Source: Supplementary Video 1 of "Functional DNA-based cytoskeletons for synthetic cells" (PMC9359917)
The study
The authors build filaments from self-assembling DNA tiles (five DNA strands per tile, forming hollow tubes), enclose them in cell-sized water-in-oil droplets made by microfluidics, and test how far they can imitate features of a natural cytoskeleton. The system is cell-free: there are no living cells in the frames.

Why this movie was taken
It is part of the basic description of the filaments in confinement. The tiles (500 nM, in buffer with 12 mM MgCl2) carry toeholds, short extensions designed for strand-displacement reactions; the video description mentions no added trigger strand. The filaments had already polymerized before filming. Single panel: Cy3-labelled DNA (orange-yellow, confocal, 561 nm excitation) over a grey bright-field image showing the surfactant-stabilized droplets in oil. The printed clock runs from 0 to 99 s; with about 100 distinct frames, they are roughly 1 s apart (our estimate). Scale bar 50 µm.

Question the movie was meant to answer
How are the DNA filaments distributed inside the droplets, and what, if anything, happens to their arrangement over time?

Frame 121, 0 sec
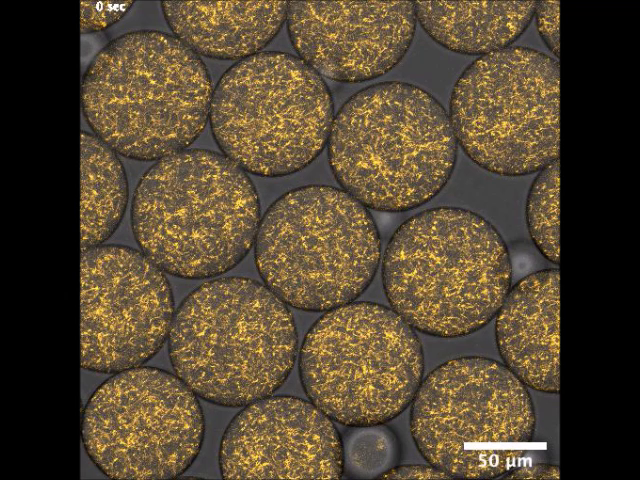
Each droplet is a cell-sized water compartment, about 75 µm across here, that holds a minimal imitation of a cytoskeleton. Five DNA strands fold into a tile, and tiles join through complementary sticky ends into hollow tubes, with magnesium screening the repulsion between their charged backbones. Unlike actin or microtubules, these tubes burn no nucleotide fuel and have no motors, so thermal motion and any flow in the droplet are the expected sources of movement. The toeholds are docking sites where an invading strand could take the tiles apart; with no such strand mentioned, they should sit idle. The movie therefore asks how the filaments arrange themselves in confinement, and whether that arrangement holds.

At the start, the tiles are already polymerized: Cy3 marks many short, bent threads, mostly a few micrometres long, with brighter knots where filaments overlap or perhaps stick together. They fill the whole optical section of every droplet, with no cortex-like ring at the edge and no single central aggregate, so neither the surfactant layer nor bundling dominates their placement. The oil between droplets is dark, so the DNA is retained. One still frame cannot separate a free suspension from a linked network, and line scanning of moving filaments may exaggerate the sideways streaks.

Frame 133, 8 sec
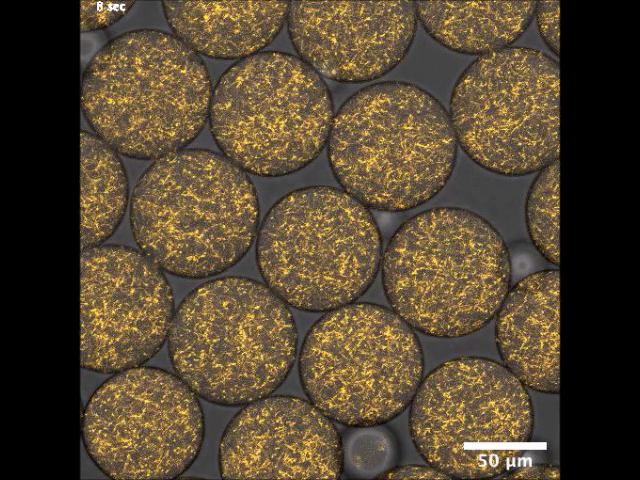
The filaments behave as a mobile suspension rather than a fixed scaffold. Most individual threads cannot be matched from one second to the next, so a permanently crosslinked gel filling the droplet, left open by the first frame, now looks unlikely. Memory grows with size: knots several micrometres wide often last a few seconds, and broader dense patches, 10 to 20 µm wide, largely keep their places through these eight seconds. Some knots are probably chance overlaps, but weak or transient sticking remains possible.

Thermal motion could account for the speed of the threads: a thin tube a few micrometres long in water should diffuse a micrometre or two and turn noticeably within a second, also passing in and out of the optical section. Wide patches should then fade much more slowly than threads, as they do. No shared drift of the pattern inside a droplet shows, down to roughly 0.1 µm per second.

The droplets shift by a micrometre or so at most, too little to explain the reshuffling. Filaments still occupy the interior without a ring at the edge, growing bundles or obvious loss of threads, as expected if the toeholds are idle.

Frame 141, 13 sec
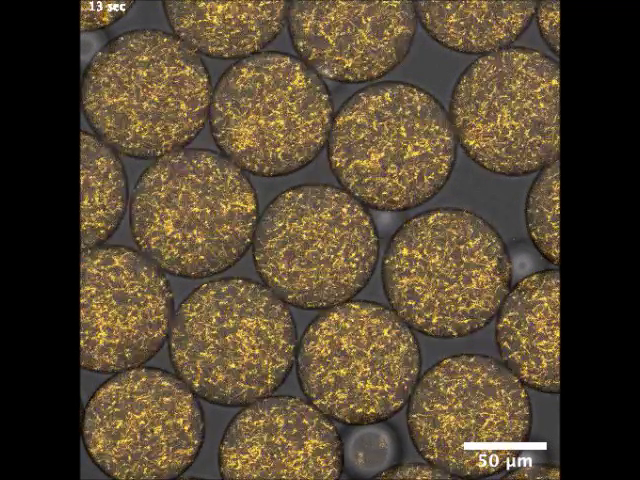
The filaments keep exchanging places while their overall distribution holds, which is what a suspension near a steady state should do. Few threads can be followed through these five seconds, yet the broad dense patches stay largely where they were, neither dissolving nor tightening into bundles. Slow diffusive spreading predicts such memory, so the patches do not by themselves show sticking.

Three touching droplets shift together: the central one, the one below it, and that droplet's neighbour on the side away from the central one each move about 2.5 µm, mostly between 8 and 10 s, while the others move less than half a micrometre. Unequal movement rules out simple stage drift and probably reflects a small slip in the packing in the oil. Filaments rearrange just as thoroughly in the stationary droplets, so droplet motion is not needed to drive them; thermal motion remains the simplest explanation.

The space between threads looks hazier, which could suggest tubes releasing tiles, but the total Cy3 signal holds, threads stay plentiful and similar in length, and video compression can leave such residue. I see no convincing disassembly.

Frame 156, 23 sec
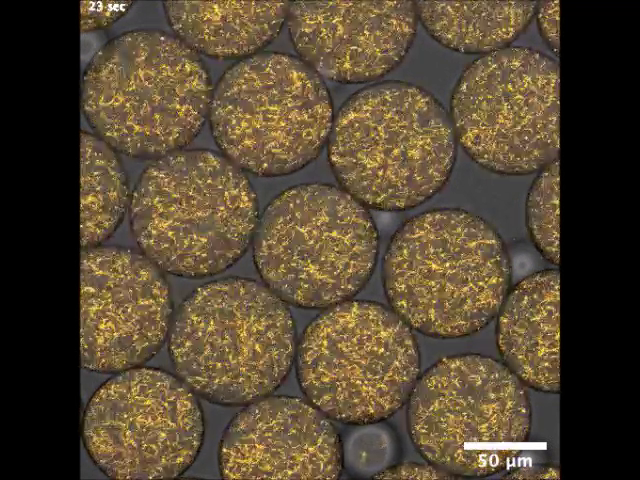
The filaments go on rearranging locally while each droplet keeps the same overall distribution. Over these ten seconds almost every thread is replaced, although the droplets hardly move. The slip seen earlier has stopped without calming the filaments, which again favours thermal motion over droplet-driven flow. Denser patches about 10 µm wide remain largely in place, each droplet with its own pattern.

Tubes meet constantly, yet no elongated bundles build up. Their like charges probably keep most contacts brief. In other work, crowding polymers bundle DNA tubes, and magnesium clusters them over an hour or more (PMC9134502); no crowder is mentioned here.

The steadiness needs a caution. A tube of this size probably wanders only a few micrometres in ten seconds, and would need tens of minutes to diffuse across a droplet, so slow gathering at the edge or settling could still be missed. The haze fluctuates with no clear loss of threads, so it still gives no evidence of disassembly.

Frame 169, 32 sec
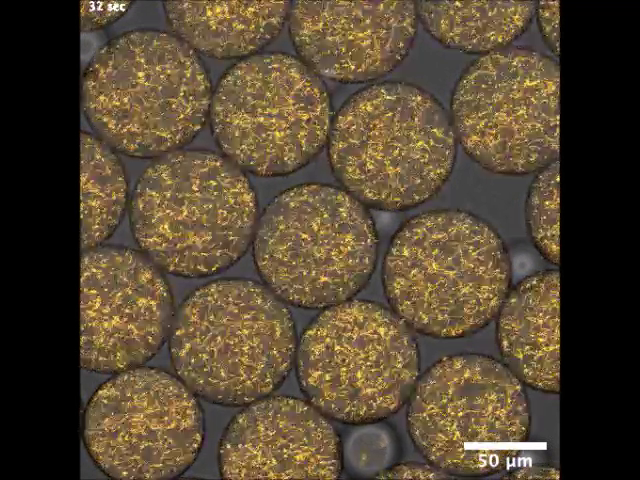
The filament suspension does not visibly change state in these nine seconds: threads keep being replaced, each droplet stays filled, and the droplets hardly move. The brief changes are at the scale of threads and small gaps. Broad dense regions stay put, including one in the upper half of the droplet below the central one, where a small cluster now stands out on the side facing the droplet to the right of the central one. I see neither elongated bundles nor disassembly.

Filament length probably helps explain the absence of a ring. In other work, single DNA tubes bend over a persistence length of 4 to 5 µm, and rings in droplets were probably bundles longer than the droplet is wide (PMC8196065). These threads are much shorter than the droplet, so most can turn without meeting the boundary.

The threads show no strong shared alignment. If most of the 500 nM tiles are in tubes, I estimate that neighbouring tubes reach into each other's space and hinder turning, yet remain far too dilute for crowding alone to align them. Such a suspension can look like a network without being linked.

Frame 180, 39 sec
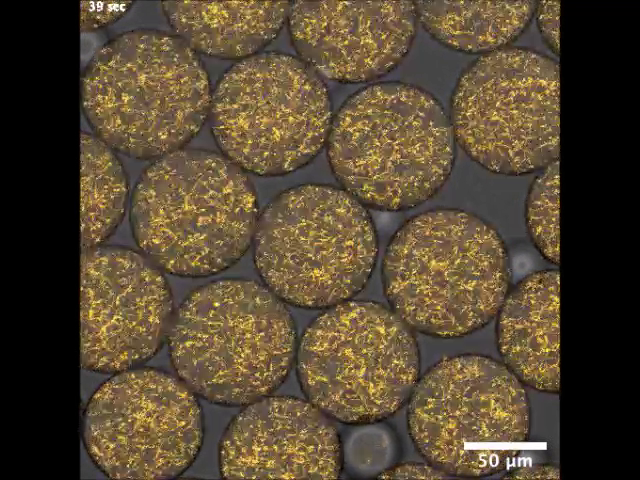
The suspension stays in the same state over these seven seconds: individual threads are replaced throughout, while the droplets keep their places and remain filled out to near the edge. In the droplet just below the central one, filaments are denser through the middle for most of the interval, and the small cluster in its upper half, facing the droplet to the right of the central one, also stays in place. Neither becomes a compact bundle. Slow spreading is enough for the broad patch. A cluster about 5 µm wide should scatter in several seconds if its tubes diffuse freely, so weak contacts or tangling probably help to hold it.

The threads themselves remain plentiful and similar in length, so the turnover is in their positions, with no visible sign of tubes breaking down. A tube's ends can probably gain or lose tiles, but inside its wall each tile is held by several neighbours. At the 12 mM magnesium used here those bonds should outlast many rearrangements. This resembles the mobility of a cytoskeleton without its fuelled turnover, although tile exchange too slow or too small to resolve would not show here.

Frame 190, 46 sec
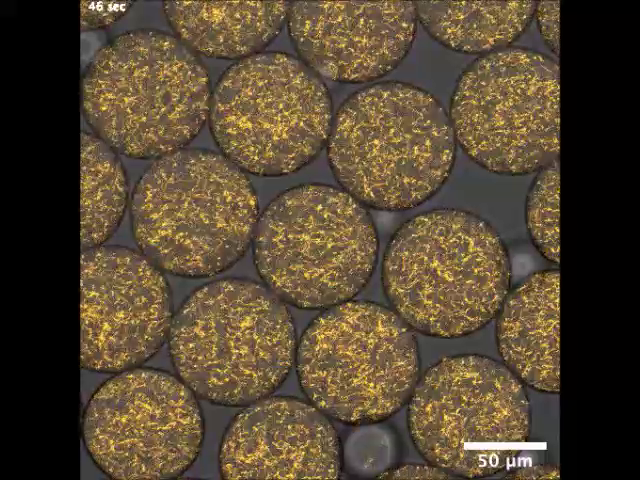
The suspension keeps its steady state for these seven seconds: thermal motion probably goes on reshuffling the threads while droplets stay put, with no ring, elongated bundle or loss of filaments.

The broad dense patch in the droplet just below the central one is useful to follow. Its threads are replaced from second to second and its outline keeps changing, yet the middle of that droplet stays somewhat richer in filaments through the interval, without becoming compact. Free diffusion can explain both. A tube shifts a micrometre or two in a second, so fine detail is lost quickly, but a density difference 10 to 20 µm wide should take tens of seconds to even out. The smaller cluster in the upper half, facing the droplet to the right of the central one, is harder to explain this way: it keeps its place throughout, though it is only about 5 µm wide. Some of its tubes are probably held by tangling or weak contacts.

Threads look somewhat sideways in the central droplet, but a milder sideways bias appears in most droplets, as line scanning of moving tubes would produce, so I do not read it as alignment.

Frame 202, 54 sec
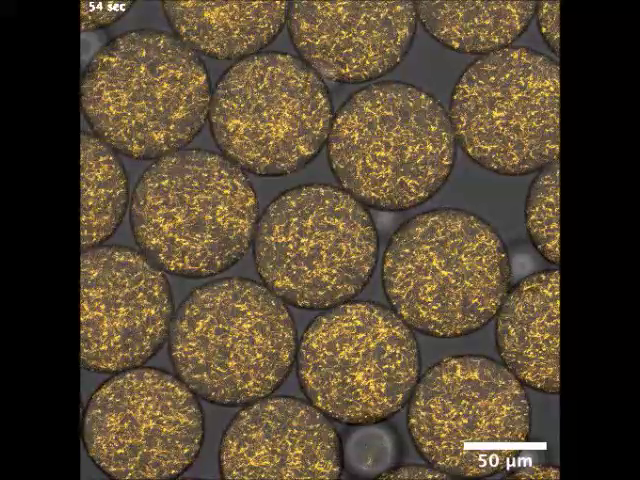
The suspension holds its steady state: most threads are again replaced within a second or so, while the droplets stay nearly still and show no ring, elongated bundle or loss of filaments.

Coarse density lasts longer. The droplet above and to the left of the central one stays richer in filaments through its middle throughout, although the threads there keep changing, and the droplet below the central one remains dense in its lower middle. Seeing this in two droplets supports slow diffusive spreading of broad patches. The small cluster in the upper half of the droplet below also keeps its place, which free spreading explains less well. The mild sideways bias of the threads persists in most droplets, so it still looks like scanning rather than alignment.

"Filled" in my earlier notes is true only on average. In every droplet the filaments look sparser outward, and the decline begins more than 10 µm inside the edge. A tube a few micrometres long loses freedom to orient only within a few micrometres of the wall, so dimming by the curved droplet is the likelier main cause.

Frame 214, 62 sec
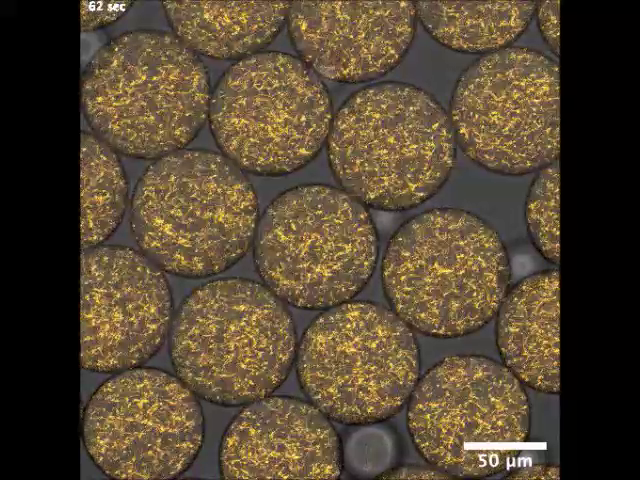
The suspension keeps its steady state, and its slower density pattern changes only in part. In the droplet above and to the left of the central one, the middle stays richer in filaments, if anything slightly more so by the end. In the droplet below the central one, the excess through the middle fades, which loose crowding should do. Yet in that same droplet the small cluster in the upper half, facing the droplet to the right of the central one, holds its place and brightens a little. Two kinds of crowding therefore seem to coexist: broad patches that spread and shift slowly, and a few small clusters whose tubes probably leave less easily. Meanwhile the droplet to the left of the central one becomes slightly denser toward its lower left.

These differences do not line up between droplets, so a common flow or heating gradient across the field is unlikely to set them; each droplet probably fluctuates independently. Settling along the viewing axis would not show in one optical section.

Cy3-marked threads remain plentiful and the total signal is steady after a minute of scanning, so I see neither disassembly nor obvious bleaching, although tubes arriving from outside the section could mask slight losses.

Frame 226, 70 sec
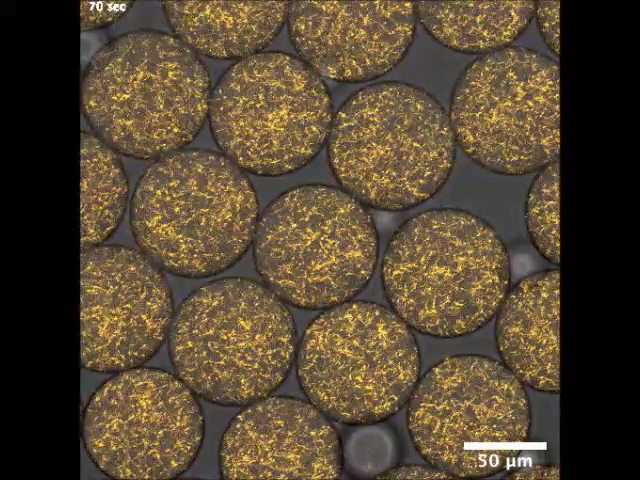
The suspension keeps its overall steady state, and one small cluster of tubes is now at its clearest. In the droplet below the central one, the knot in the upper half, facing the droplet to the right of the central one, becomes about twice as bright as its surroundings, stays about 5 µm wide and moves by no more than a micrometre or two. It has been in this place since well before this interval. Its threads turn over more slowly than those elsewhere in the droplet, though they do turn over. Free tubes should scatter from a patch of this width in several seconds, so tangling or weak, reversible contacts probably hold part of the cluster. It could also be drifting into focus from above or below. It does not lengthen into a bundle, and one knot says little about most filaments.

The droplet above and to the left of the central one keeps its dense middle, so broad density fades slowly, with tubes probably also entering from above or below the optical section. The droplets stay put, with no ring or clear filament loss.

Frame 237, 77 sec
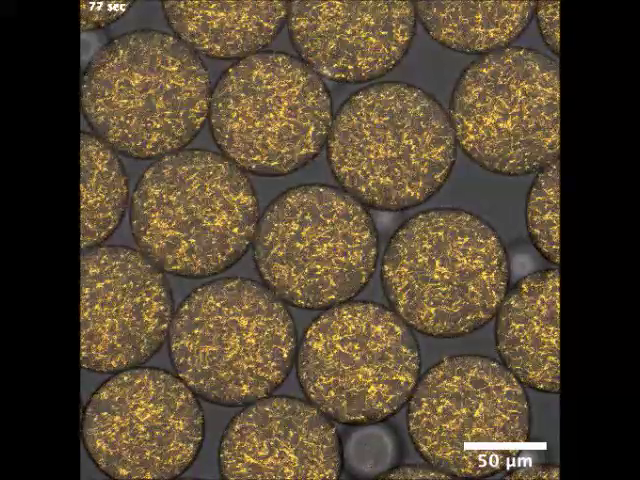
The suspension keeps its steady state, and the cluster I singled out at 70 s persists. In the droplet below the central one it is still near its brightest until about 75 s, then looks broader and fainter, but its site remains clearly denser than its neighbours at 77 s. If these are partly the same tubes, something slows their escape; if newcomers replace them, the site must keep capturing tubes. Either would fit tangling or weak, reversible contacts, and neither yields a growing bundle.

Simple counting probably explains much of the faster patchiness. If most tiles are in tubes about 4 µm long, I estimate that a patch 5 µm wide within the optical section holds only several tubes, so gaining or losing two or three changes its brightness markedly. Counting alone would not keep a patch in one place, however. Dense spots in the lower middle of this droplet have also kept their places for longer than a few seconds, beside tube-poor gaps. The dense middle of the droplet above and to the left of the central one eases slightly. The droplets hardly move, and threads remain plentiful.

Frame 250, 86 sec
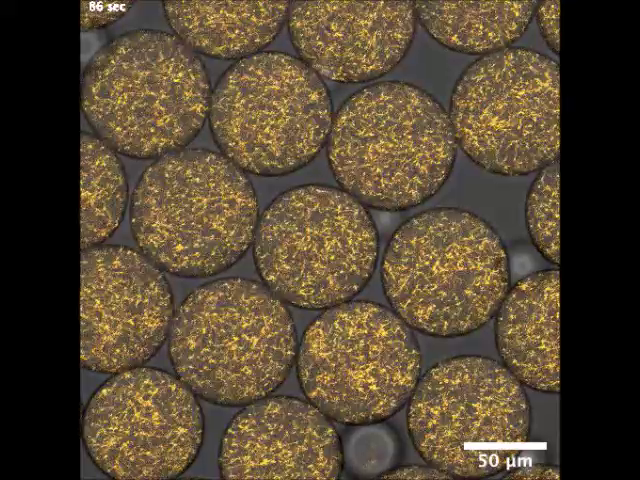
The suspension keeps its steady state, with gaps and clusters behaving differently. In the droplet below the central one, several shallow tube-poor gaps partly refill within a few seconds, which is reasonable if tubes enter from every side and from above or below the optical section. The lower margin of that droplet stays poor in tubes. A network crosslinked throughout would probably have kept even its small pores open, so the refilling favours mostly separate tubes.

The bright cluster in the upper half dims around 81 s and is strong again from 83 to 85 s, in the same place to within a micrometre or two. The recurrence at one site suggests that it never fully broke up, although nothing shows how many of its tubes are the same. It still does not lengthen into a bundle. The droplet below and to the left of the central one gradually loses part of its dense middle.

Threads look finer in some droplets at 86 s, but their sharpness varies from frame to frame, so I do not read this as shortening. The droplets hardly move.

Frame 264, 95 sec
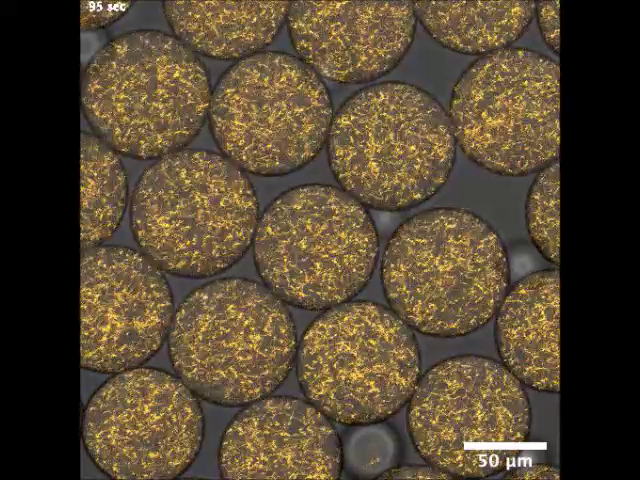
The suspension ends this interval in the same steady state: thermal motion probably keeps replacing threads while the droplets stay nearly still, with no ring, elongated bundle or clear filament loss. In the droplet below the central one, the cluster in the upper half dims but remains at its site, while two dense spots close together in the lower middle become the most prominent. These lower spots also keep their places, so a few slow clusters can coexist, gaining and losing tubes independently. In the droplet to the right of the central one, filaments crowd through the middle until about 94 s, then ease slightly.

The droplet below the central one still looks richest in filaments. Chance loading is an unlikely cause: I estimate that a droplet this size holds tens of thousands of tubes, so random differences in total should be under about one percent, while this droplet is roughly ten percent brighter than the average. Tubes are more likely unevenly spread within that droplet, or the optical section crosses it at a different height; uneven mixing before encapsulation also remains possible.

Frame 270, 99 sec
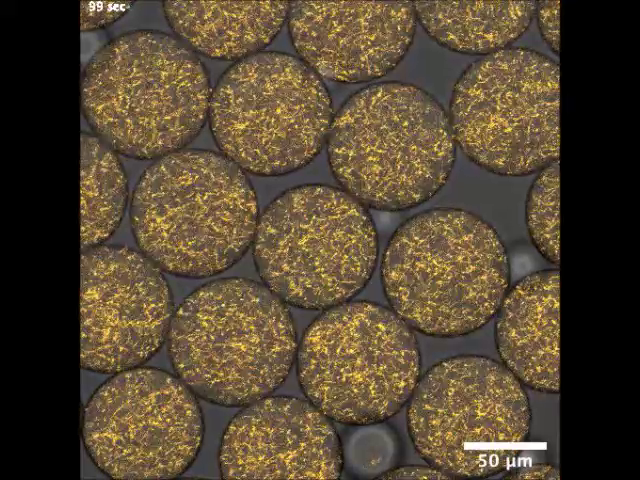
The suspension finishes much as it began: thermal motion probably still reshuffles most tubes, while the droplets stay still and threads remain plentiful, with no ring or elongated bundle. In the droplet to the right of the central one, the crowding through the middle continues to ease. The droplet below the central one stays richest in filaments; its upper cluster is now fainter than it has been for over a minute, while the dense spots in its lower middle hold their places.

For the movie's question, the tubes occupy the droplet interior as a mostly mobile population, without a network fixed throughout, whose average arrangement holds while its members change places. A minority sit in small clusters that outlast free diffusion, probably through tangling or weak, reversible contacts. Tubes this size probably need tens of minutes to diffuse across a droplet, so 99 s cannot exclude slow settling or gathering at the edge. Intact tubes fit idle toeholds, but only adding an invading strand would test whether they work. Extensive bundling or binding to the edge would probably need added crosslinkers, crowders or membrane attachment, as in other work (PMC9134502).

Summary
Each droplet is a cell-sized water compartment holding DNA tubes, a cytoskeleton imitation without fuel, motors or added crosslinkers. Five strands form a tile, and tiles join by sticky ends into tubes; the toeholds should stay idle without an invading strand. At 0 s, Cy3 marks many bent threads, mostly a few micrometres long, throughout every droplet's optical section. From the first seconds to 99 s, most threads are replaced within about a second, probably by thermal motion within the section and through it. Three touching droplets slip about 2.5 µm together, mostly between 8 and 10 s, then nearly stop, yet the tubes keep rearranging, so droplet movement is not needed to drive them. Memory grows with size: patterns about 5 µm wide fade over several seconds, while dense patches 10 to 20 µm wide keep much of their layout for tens of seconds. In the droplet below the central one, a cluster about 5 µm wide emerges from about 20 s, stays in place to within a micrometre or two, is brightest at about 60 to 75 s, and is fainter but still present near the end. It never lengthens into a bundle. No ring, strong alignment, clear disassembly or obvious bleaching appears.

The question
The tubes fill the droplet interior, reaching close to the edge, with neither a cortex-like ring nor a central aggregate. They look sparser outward in every droplet. Individual positions change continually while the overall arrangement holds: neighbouring time points such as 46 and 54 s share broad patches but have different threads. The movie answers clearly for one optical section over 99 s, and only partly for the whole droplet and longer times. Tubes this size probably need tens of minutes to diffuse across a droplet, so slow settling or gathering at the edge could be missed. The rapid loss of threads matches an estimate for free diffusion at about 0.5 µm² per second, and no drift of the pattern is detectable, so thermal motion is well supported for most tubes, though single tubes were not tracked.

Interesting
Not all tubes behave as freely diffusing ones. In several droplets, patches 5 to 10 µm wide keep part of their layout over 40 s, whereas an estimate for free tubes 4.5 µm long predicts almost none. Compression of the video is unlikely to create this. I am fairly confident in the pattern, less in the cause: a share of longer tubes, tangling, or reversible sticking, perhaps through magnesium or between toeholds. In related work, magnesium clusters DNA tubes over an hour or more (PMC9134502), and dense tubes in droplets look entangled (PMC8196065). In this study's companion movie of aptamer-modified tubes, with nucleolin and 20 mM magnesium, clumps keep their places for minutes. Mixing sparse tubes carrying a second dye would show whether the same tubes stay; photobleaching a cluster would measure exchange; tiles without toeholds and different magnesium levels would test the contacts.

The droplet below the central one is about ten percent brighter than the average, which could reflect uneven mixing or section height; confidence is low. The outward dimming begins more than 10 µm inside the edge, further than a short tube's contact with the wall should reach, so optical dimming is the likelier main cause. Three-dimensional stacks with a soluble reference dye would separate it from real tube depletion.

